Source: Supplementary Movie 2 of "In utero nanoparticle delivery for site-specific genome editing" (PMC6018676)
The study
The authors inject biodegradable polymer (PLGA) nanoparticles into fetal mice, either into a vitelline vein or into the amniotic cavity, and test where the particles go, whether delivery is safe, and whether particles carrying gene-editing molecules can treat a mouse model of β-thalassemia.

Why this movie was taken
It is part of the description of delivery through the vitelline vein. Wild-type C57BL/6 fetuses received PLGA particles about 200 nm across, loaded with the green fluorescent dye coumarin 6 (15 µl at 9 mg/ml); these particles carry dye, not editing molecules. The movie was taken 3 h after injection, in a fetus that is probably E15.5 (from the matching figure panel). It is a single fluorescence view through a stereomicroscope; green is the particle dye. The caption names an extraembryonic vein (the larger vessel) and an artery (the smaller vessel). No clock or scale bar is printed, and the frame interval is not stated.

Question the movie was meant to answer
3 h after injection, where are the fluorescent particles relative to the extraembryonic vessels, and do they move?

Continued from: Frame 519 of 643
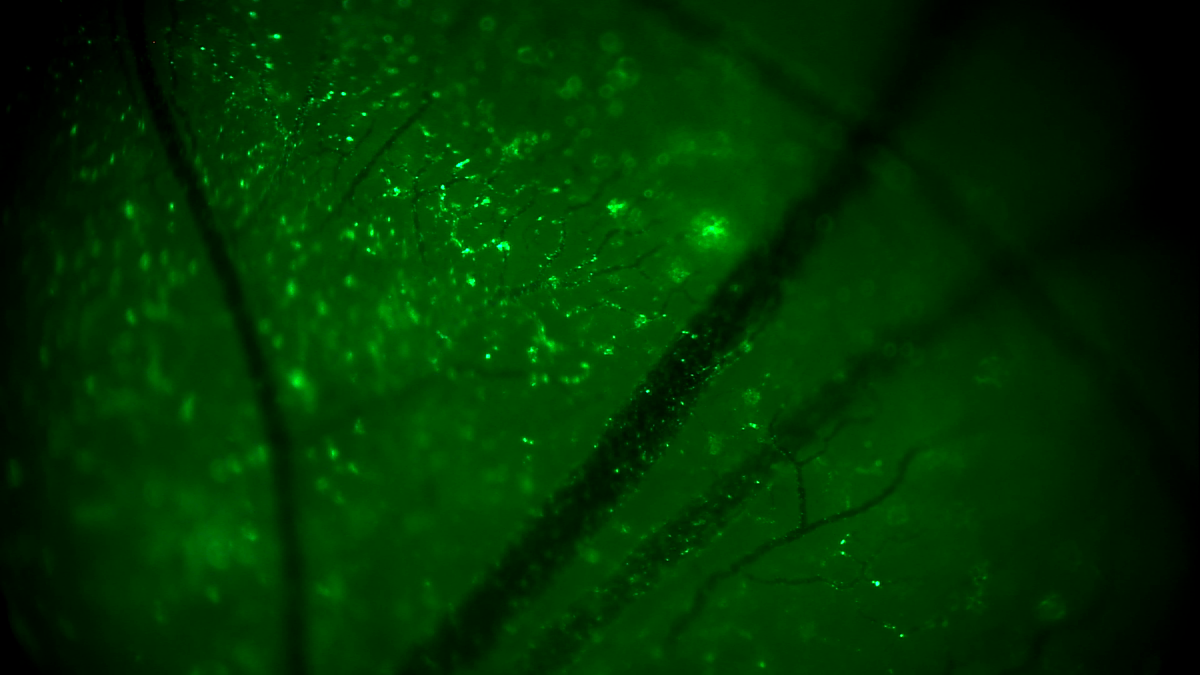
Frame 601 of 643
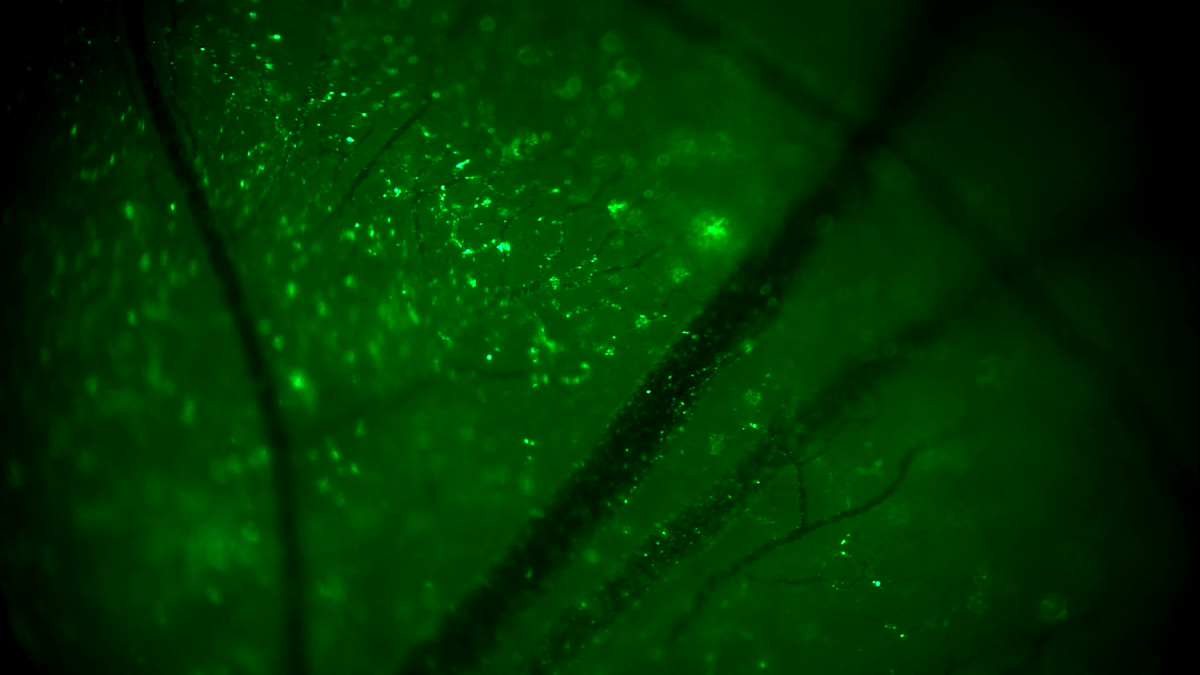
The fetal heart is still driving the circulation in a nearly regular rhythm, and the long rest of the vessel bed lets blood flow be read separately from tissue movement. The artery's coumarin 6 puncta stop near frames 523, 547, 571 and 596, about 24 frames apart. Between stops they drift back and then surge forward. Surges account for the fainter, lengthened puncta around 560 and 587, while sharp dots mark the stops. By 601 the blood is drifting back again. Granular clusters beside the artery stay put and resolved throughout, so this is flow and not sliding tissue.

The wider vessel's puncta keep moving the other way without reversing, and quicken and slow modestly at about the same spacing, so the pulse probably reaches the vein in damped form. Brief bright bodies around 546 and 560 are probably passing aggregates or loaded cells. One bright punctum over this vessel persists, probably retained in the covering layer.

The large glow keeps its branched core, so the slow tilting I inferred has probably ended. Neither the retained nor the circulating pool is visibly depleted.

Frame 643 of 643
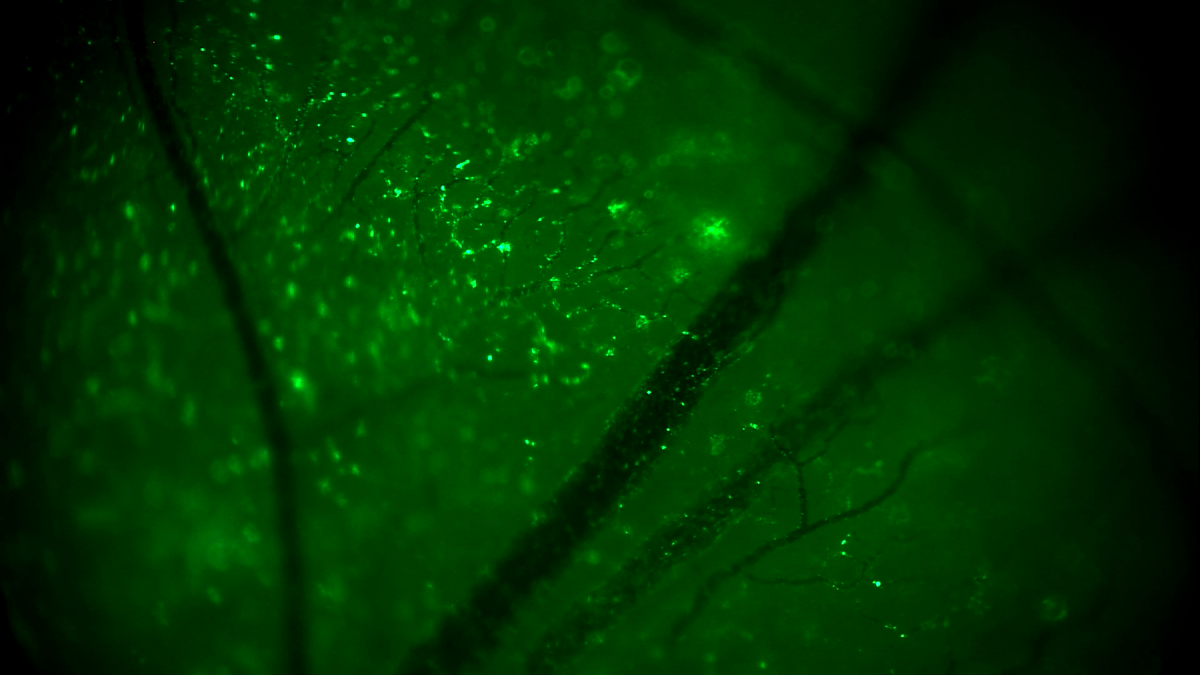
The fetal heart is still moving particle-laden blood through both vessels at the end of the movie, and the vessel bed stays at rest. The artery completes one more forward surge, with coumarin 6 puncta faint and streaked along the vessel at about frames 608–615. They slow to sharp dots, stop near 625 and then drift back to the last frame. The wider vessel's puncta keep drifting in the opposite direction to the surge and remain mostly compact, as expected of slower venous blood. A bright pair near its edge at about 608 is probably passing cargo.

The beaded branches, the row along the wider vessel's edge and one bright punctum over it persist, marking the retained pool. At 3 h, the signal is therefore both circulating and held in or near membrane vessels, with no clear depletion of either. The opposite directions and the pulsing of one vessel alone support the named vein and artery. The movie leaves the heart rate in real time, the cells holding the particles and whether individual puncta are aggregates or loaded cells unresolved.

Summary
The fetal heart keeps coumarin 6-labelled cargo circulating 3 h after injection, while other labelled material stays in the membranes. No clock is printed, so times are frame numbers. In the thinner vessel, probably the artery, blood surges forward, stops, drifts back and surges again. The cycle takes about 40 frames before frame 160 and, less regularly at first, about 24 afterwards. The surges are strongest early. Over about 205–391 forward and backward steps nearly cancel, and net progress returns after 437. In the wider vessel, probably the vein, puncta drift steadily the other way, varying in speed but never reversing.

The vessel bed also slides beneath a covering layer. It makes one large excursion (out at about 161–173, back by about 203), a small one (393–413) and a second large one (out at 413–423, back at 429–451). Long still spells between them favour fetal movement or uterine contraction over regular maternal breathing. Dashes lying across the vessels then report tissue motion, not flow.

Granular clusters travel with the bed and pass through focus, while beaded fine branches largely stay with the covering layer. By 643 the bed is close to its frame 1 position, and neither retained nor circulating signal has visibly changed overall.

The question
The movie answers it well. Particle signal lies within both central vessels, along fine branches and in clusters between vessels. Some of it moves with the blood: individual puncta can be followed along both vessels while neighbouring clusters hold still, best seen at frames 1–160, 205–391 and 451–643. The arterial surge and the venous flow run in opposite directions, which supports the caption's artery and vein. Other signal is retained, as the beaded branches and clusters keep their patterns from frame 1 to 643 apart from tissue sliding and focus changes.

Some bright puncta over the wider vessel stay with the covering layer, so overlap does not prove a particle is inside it. Absolute speed, heart rate in beats per minute and the cells holding particles remain unresolved, and puncta may be single particles, aggregates or loaded cells.

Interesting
First, arterial blood runs backward for part of every cycle. In mice, forward flow at the end of diastole was found in the vitelline artery only at E18.5, and opening the maternal abdomen lowered embryonic heart rate [PMC4227466]. The backflow could therefore reflect normal high resistance at this age, a heart slowed by surgery, or an effect of the injection. I am confident of the reversal, unsure of its cause. Timed imaging of uninjected fetuses, with Doppler before and after exposure, would separate these.

Second, similar-sized granular clusters recur throughout the sliding bed. They may be groups of loaded macrophages or endothelial cells, or particles trapped in small vessels. I am confident they are retained, unsure what they are. Sections stained for F4/80 and CD31 would test this.

Third, the bead-lined branches and the large vessel on the far side of the densely labelled field barely move when the central pair slides, and that large vessel shows no clear puncta. The covering layer might include maternal uterine vessels; if so, beads there would raise the question of particle leakage or transfer. This is tentative, since depth could hide puncta. Separate maternal and fetal vessel labels with confocal depth sections would decide.

